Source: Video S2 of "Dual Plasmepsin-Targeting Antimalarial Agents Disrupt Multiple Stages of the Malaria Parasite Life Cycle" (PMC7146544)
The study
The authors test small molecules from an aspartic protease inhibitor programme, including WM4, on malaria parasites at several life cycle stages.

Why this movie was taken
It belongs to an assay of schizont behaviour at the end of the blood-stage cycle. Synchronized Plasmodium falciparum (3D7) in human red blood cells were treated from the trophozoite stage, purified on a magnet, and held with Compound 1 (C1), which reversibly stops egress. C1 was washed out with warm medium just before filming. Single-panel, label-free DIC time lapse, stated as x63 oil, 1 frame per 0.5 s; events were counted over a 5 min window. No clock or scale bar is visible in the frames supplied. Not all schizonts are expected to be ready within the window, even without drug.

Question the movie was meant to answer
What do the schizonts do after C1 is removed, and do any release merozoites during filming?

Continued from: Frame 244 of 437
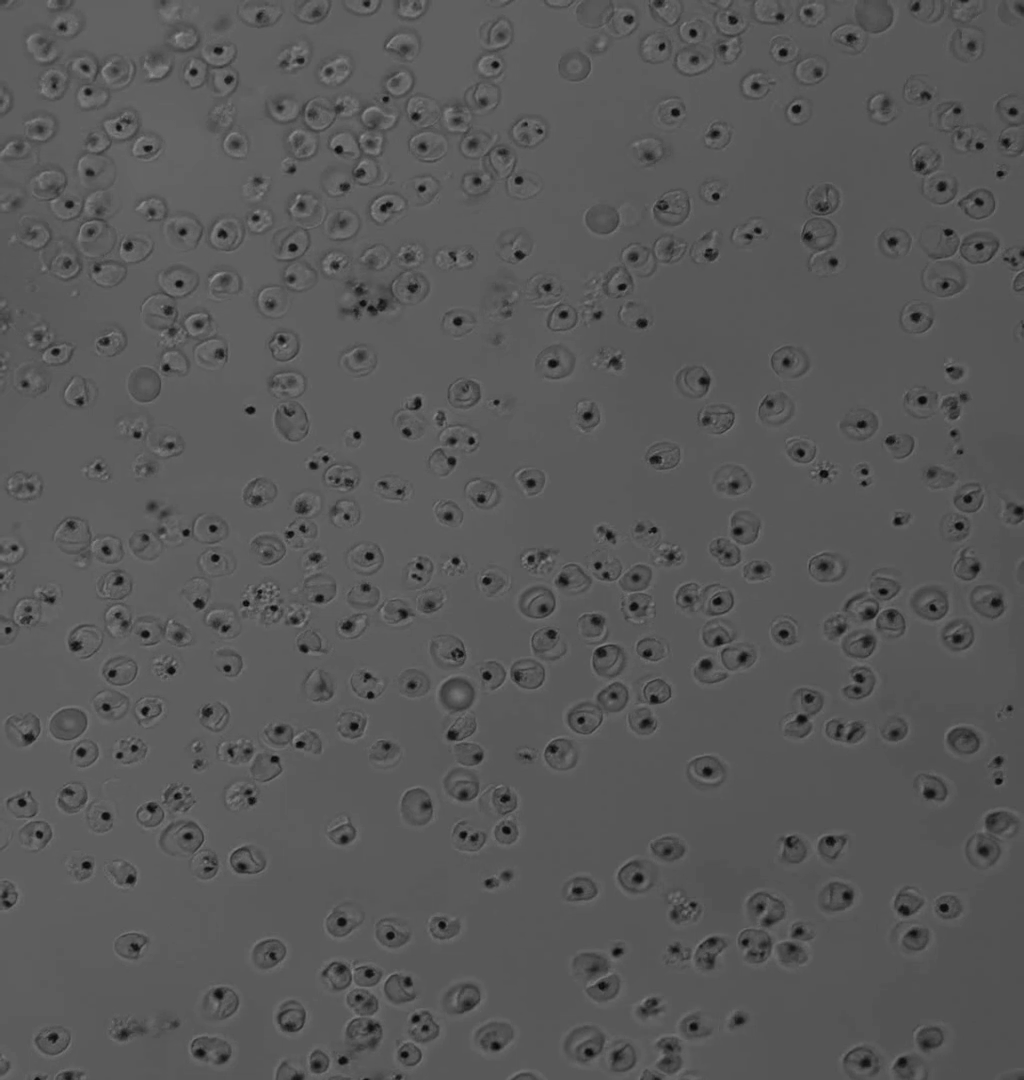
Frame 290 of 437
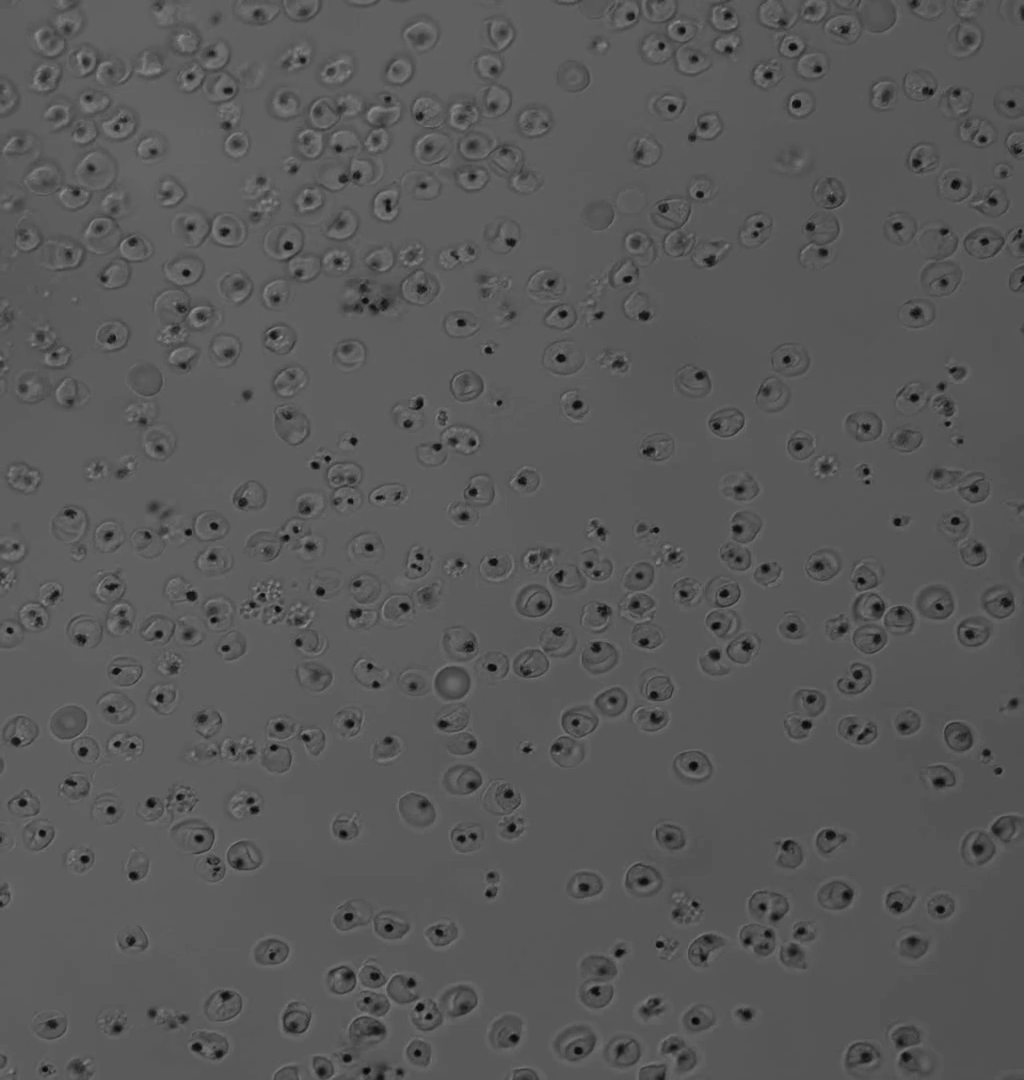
A brood in the upper left begins to come apart, the best candidate so far for release within view. At 122 s it is a compact, rounded group beside its pigment. From about 130 s its granules become distinct, and by about 142 to 145 s they have moved away from the haemozoin, as merozoites do when they leave the residual body. The change takes some 10 s and the granules stay close together. No host membrane can be resolved around the group beforehand and focus there is soft, so this may be slow egress or late loosening of an already exposed brood.

Near the bottom left edge, the settling clump is now sharp, with its own pigment, and lies clear of the intact rosette. Elsewhere, rosettes remain cohesive around or beside their haemozoin, including the isolated one in the right half and the group among the lower-right schizonts.

A faint diffuse patch lies among the upper-right cells; it could be a lysed cell or a clump out of focus, and I cannot trace it to a rupture.

Most schizonts stay enclosed. Slow, poorly dispersing release fits weak SUB1 activity, but incomplete segmentation would also keep merozoites together.

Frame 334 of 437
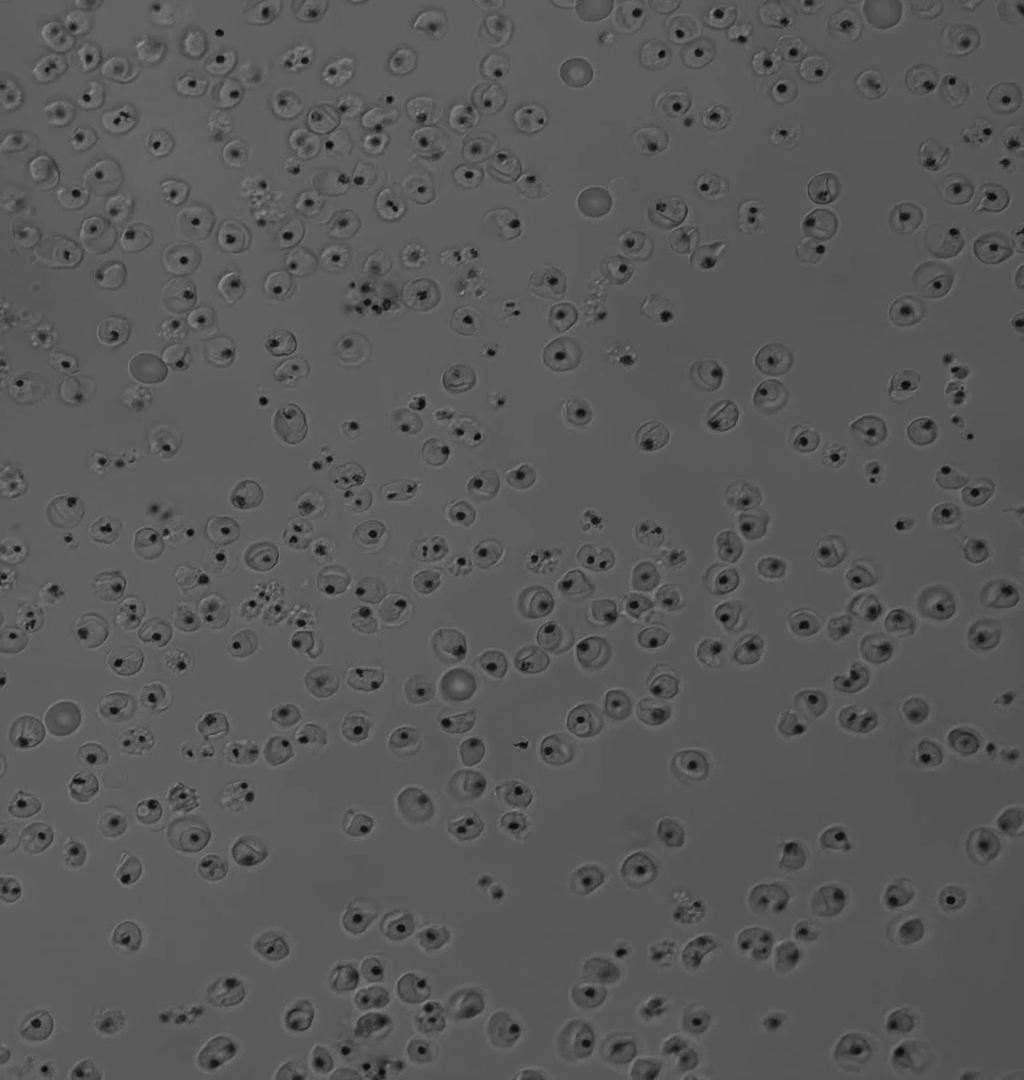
The upper-left brood spreads further, while the schizonts around it still hold their parasites about 167 s into filming. Its granules extend to about one and a half cell widths by 156 s, reaching a neighbouring rosette and an intact schizont, and a lone granule appears nearby at about 165 s. Most of the merozoites still stay in a loose mass between two pigment bodies, so separation is partial. A brood scattering freely would have left the residual body within seconds.

Internal arcs around the haemozoin persist in many other cells, so the population shows no coordinated advance toward egress.

Near the bottom left edge, the rosette stays round and the pigmented clump beside it stays separate. The isolated rosette in the right half keeps its merozoites in a ring around central haemozoin, as it has from the start. The faint patch among the upper-right cells was probably an out-of-focus pigmented cluster, since one now appears close by; lysis there looks less likely.

A cell near the upper right edge looks more granular, but late refocusing makes exposure uncertain. Poor separation fits inactive SUB1, incomplete segmentation or handling damage equally well.

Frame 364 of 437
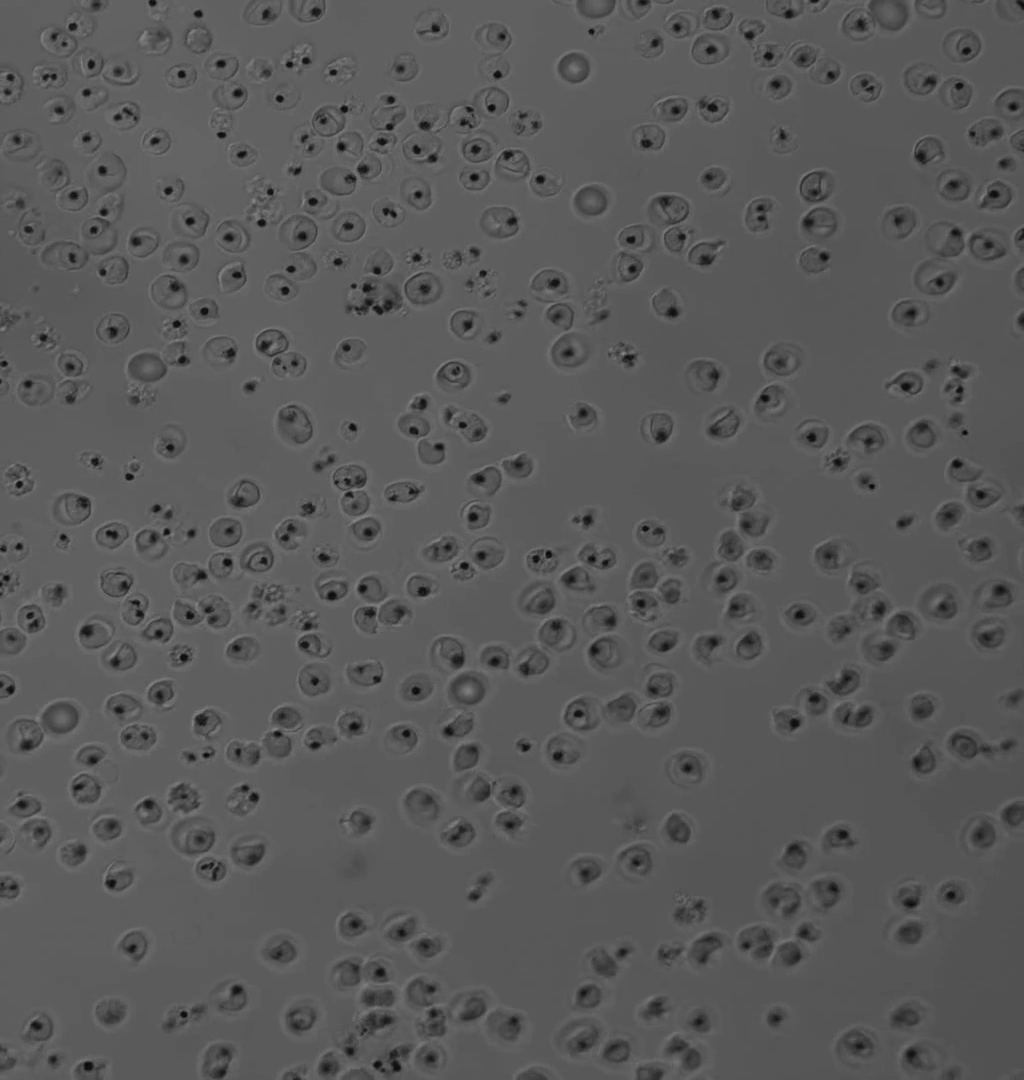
The schizonts still hold nearly all their parasites inside host cells about 182 s into filming, and no cell bursts and scatters merozoites. The granular cluster in the crowded centre, with loose-looking edges before, now forms a compact round group with two pigment spots. The rosette near the bottom left edge also looks smoother, though focus has softened there. I may therefore have counted some segmented schizonts, still held by a thin host membrane, as exposed broods.

A faint patch beside an intact pigmented cell in the lower right half resolves into a few small granules. That neighbour keeps its outline throughout, so the material is more likely drifting or settling debris than a brood it released.

A pigmented cell in the upper left now looks lobed, but it sheds nothing and may have turned. If some broods are segmented and still enclosed, immaturity alone would explain less of the quiet, though impaired SUB1 activation remains unproven.

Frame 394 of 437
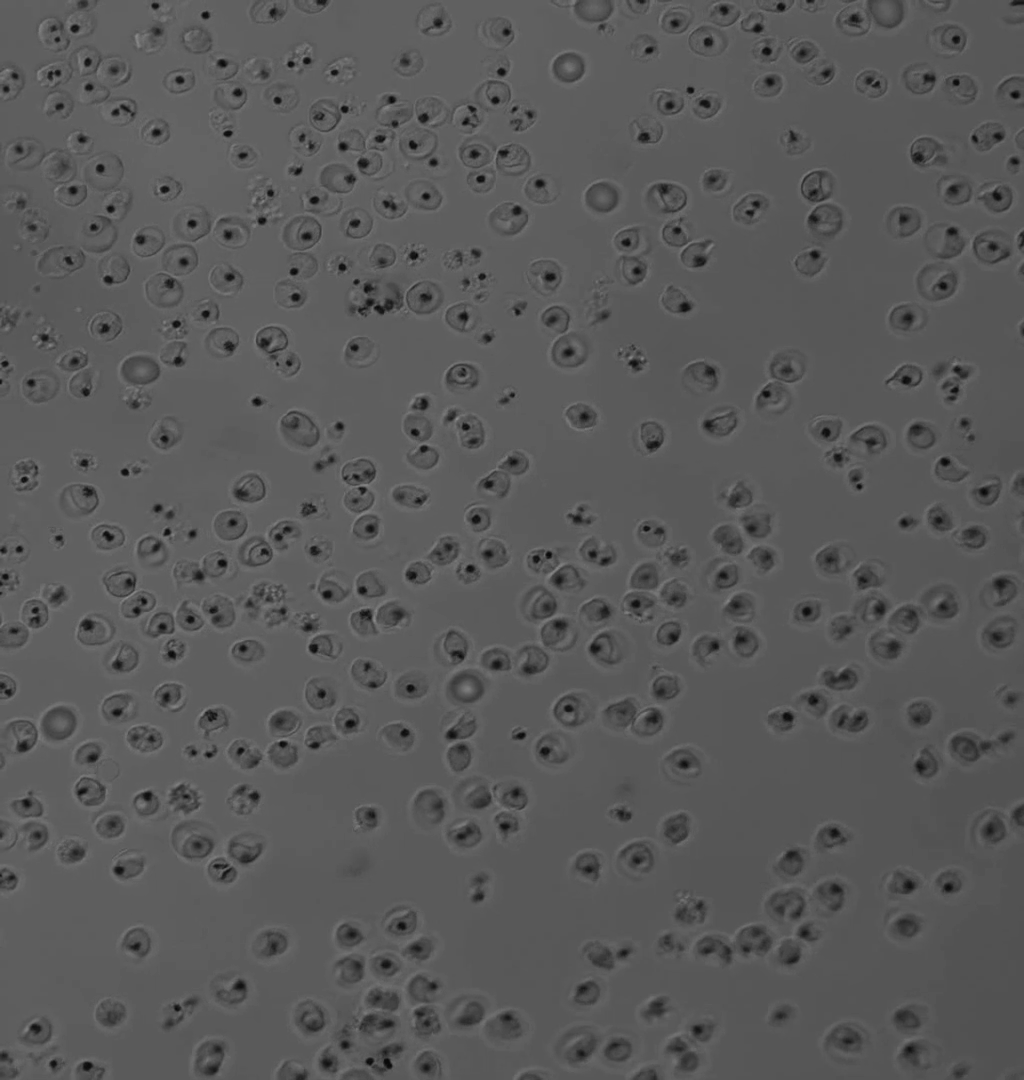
The schizonts remain overwhelmingly enclosed about 197 s into filming, and no new burst sends merozoites into the medium. Internal arcs persist, and a notched, pigmented cell in the upper right half now has a smooth oval outline, so it probably turned within an intact host membrane.

The group near the bottom left edge stays round, with a mottled interior and a fairly smooth rim, so it may be a segmented schizont still held by a membrane, though focus is soft there. The lower-left cluster is distinctly lobed around its haemozoin and still holds together, as does the large granular cluster left of centre. Exposed broods and segmented schizonts may therefore coexist. In the upper left, the loosened brood keeps most of its granules in place, with one or two single granules beside it.

The small granules in the lower right half now appear as a compact, pigmented clump, probably a residual body from an earlier rupture settling into focus. The quiet of most cells fits blocked SUB1 maturation, but still cannot exclude immaturity or incomplete recovery from C1.

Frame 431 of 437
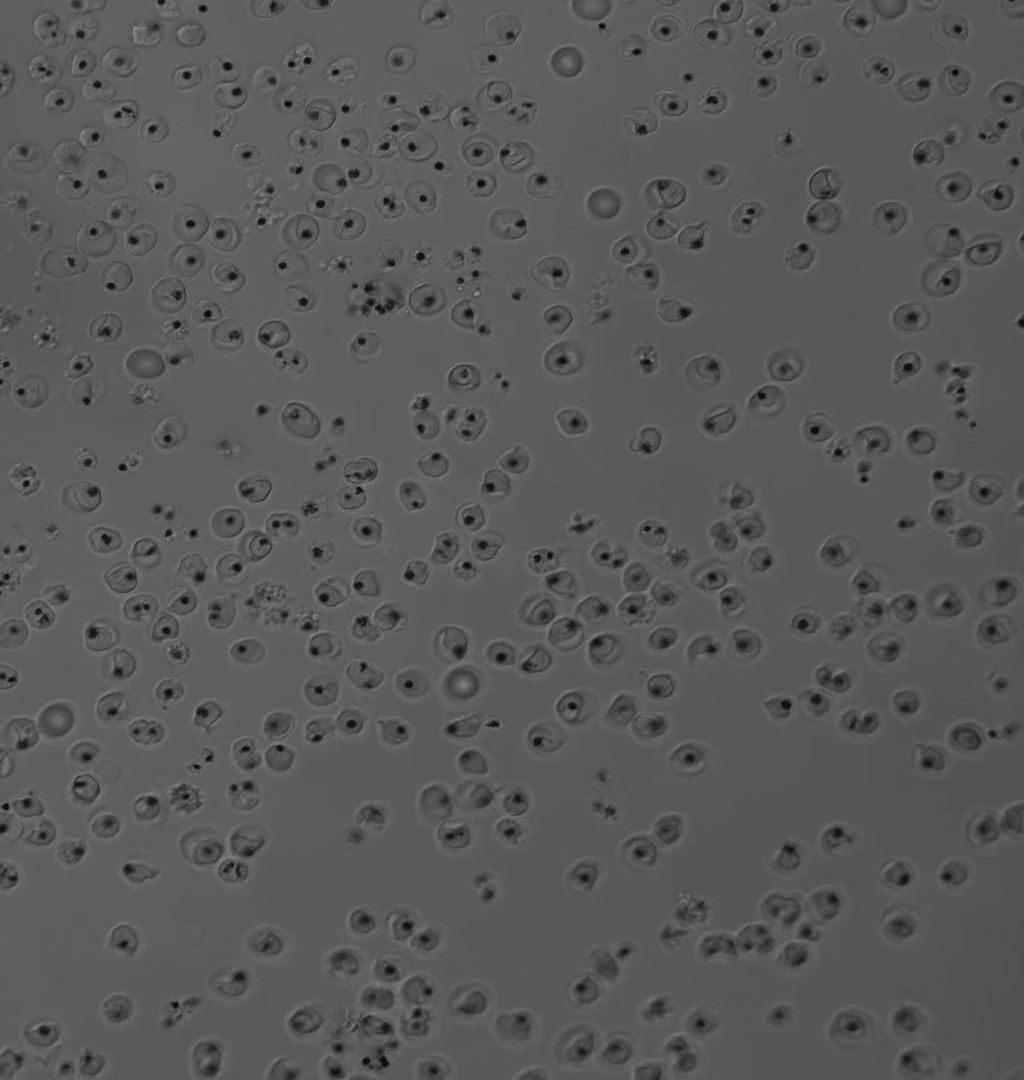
The schizonts reach about 215 s, almost the end of the file, with nearly all parasites still in their host cells and no new burst. Haemozoin stays compact and internal arcs persist in many cells, so the population shows no collective step toward egress.

A pigmented cell in the upper right half now looks knobbly, but nothing leaves it, so it may be a segmented schizont that has turned. The lower-right clump looks looser beside a second small piece, which was already there as a faint patch, so the pair is probably drifting remnants. The lower-left rosette and the central granular cluster remain cohesive, and the upper-left brood stays a loose mass.

This outcome fits WM4 blocking plasmepsin X and so leaving SUB1 inactive. In the companion movie, presumably the no-drug control, at least three broods burst and scatter within about 50 s, so C1 washout alone can permit egress in such an assay. Recovery time still matters: with other PKG inhibitors, first egress came about 17 min after washout (PMC7365400), and the delay before filming may differ between the two files.

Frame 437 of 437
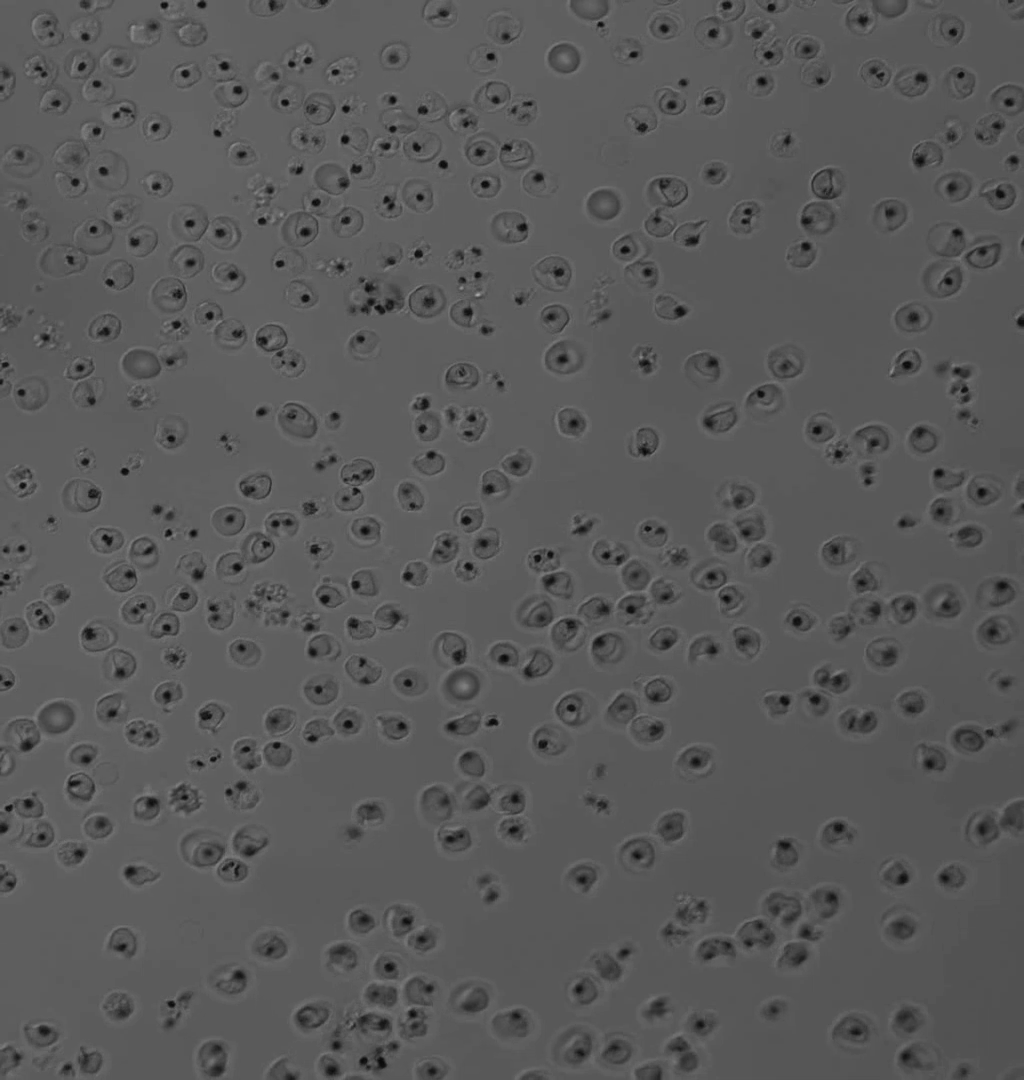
The schizonts end the file at about 218 s much as they were 3 s earlier: nearly all parasites remain inside their host cells, and none bursts or scatters merozoites. The pigmented cell in the upper right half that had looked knobbly is smooth-edged again, so it probably turned or shifted in focus within an intact host membrane. The cell with two pigment spots just right of the lower-left rosette is granular, as it has been since early in the file, and sheds nothing. The rosette and the central granular cluster stay cohesive, and the lower-right remnants do not spread.

Across the file, release was rare and incomplete: separate granules spread from the left margin with their source unseen, and one upper-left brood loosened without scattering. No intact schizont was seen to rupture. That is what weak or inactive SUB1 would produce if WM4 blocks plasmepsin X, but neither enzyme is visible here, and the drug treatment itself is inferred from file order. Immaturity and slow recovery from C1 remain open.

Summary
P. falciparum* schizonts divide inside a vacuole within the red cell and must break two membranes to escape. In other work, removing C1 restores PKG signalling, which releases SUB1; the vacuole membrane then fails, the host membrane ruptures and merozoites scatter. WM4, if present, should inhibit plasmepsin X and leave SUB1 immature. Here most parasites were enclosed around compact haemozoin at 0 s and remained so at 218 s, many with internal arcs. Merozoite-like rosettes were present from the start and stayed largely cohesive. Two local exceptions stand out. From about 53 s, separate merozoite-sized granules spread from the left margin in the upper left, reaching about two cell widths by 122 s, with their source unseen. From about 130 to 165 s, a compact brood in the upper left parted from its haemozoin and loosened over about one and a half cell widths without scattering. A cluster left of centre also opened into several pigmented lobes. Several pigmented clumps, including one beside the bottom-left rosette at 102 to 145 s, settled into focus and were not new ruptures. The population showed no collective step toward egress.

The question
After C1 removal, most schizonts stay enclosed, and no intact schizont is seen to burst. Frames 1, 126, 244, 364 and 437 support this; frames 112 to 205 show the free granules at the margin, and frames 258 to 330 the loosening brood. Release is therefore rare and mostly incomplete, not strictly absent. In the companion movie, presumably the no-drug control, at least three broods burst and scatter within about 50 s, so similar events here would have been recognisable. Drift and focus changes could still hide a small or out-of-plane event, and the file spans about 218 s at the stated rate, not 5 min. It cannot say why the schizonts stayed quiet: blocked SUB1 maturation is the best fit given the companion movie, but immaturity and a different delay after C1 washout remain possible. The drug assignment is inferred from file order.

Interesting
First, rosettes, including the isolated one in the right half, stay together for minutes, and the upper-left brood loosens without scattering. With plasmepsin X knocked down, merozoite clusters accumulate and some rupture only partly or disperse poorly (PMC5928414), so this may be the same defect. Tethering by residual cytoplasm, unprocessed surface proteins or a thin surviving membrane would all look alike. Cohesion is clear; the cause and exposure are uncertain. A host-membrane dye, a vacuole marker and MSP1-processing blots with and without WM4 would test this.

Second, many schizonts keep an internal arc to the end. If it is the vacuole membrane, they are stalled before its breakdown; if it is the parasite's edge, they may simply be immature. Cells with similar arcs also persist in the companion movie, so the arc alone does not mark a drug block. A fluorescent vacuole-membrane marker with a DNA stain to count nuclei would separate these.

Third, some cells carry two pigment spots, probably double infections, although clumped crystals within one parasite are possible. Two broods could reveal whether egress is timed by each parasite or by shared host-membrane failure. Mixing differently labelled parasite lines and filming their egress without drug would test it.

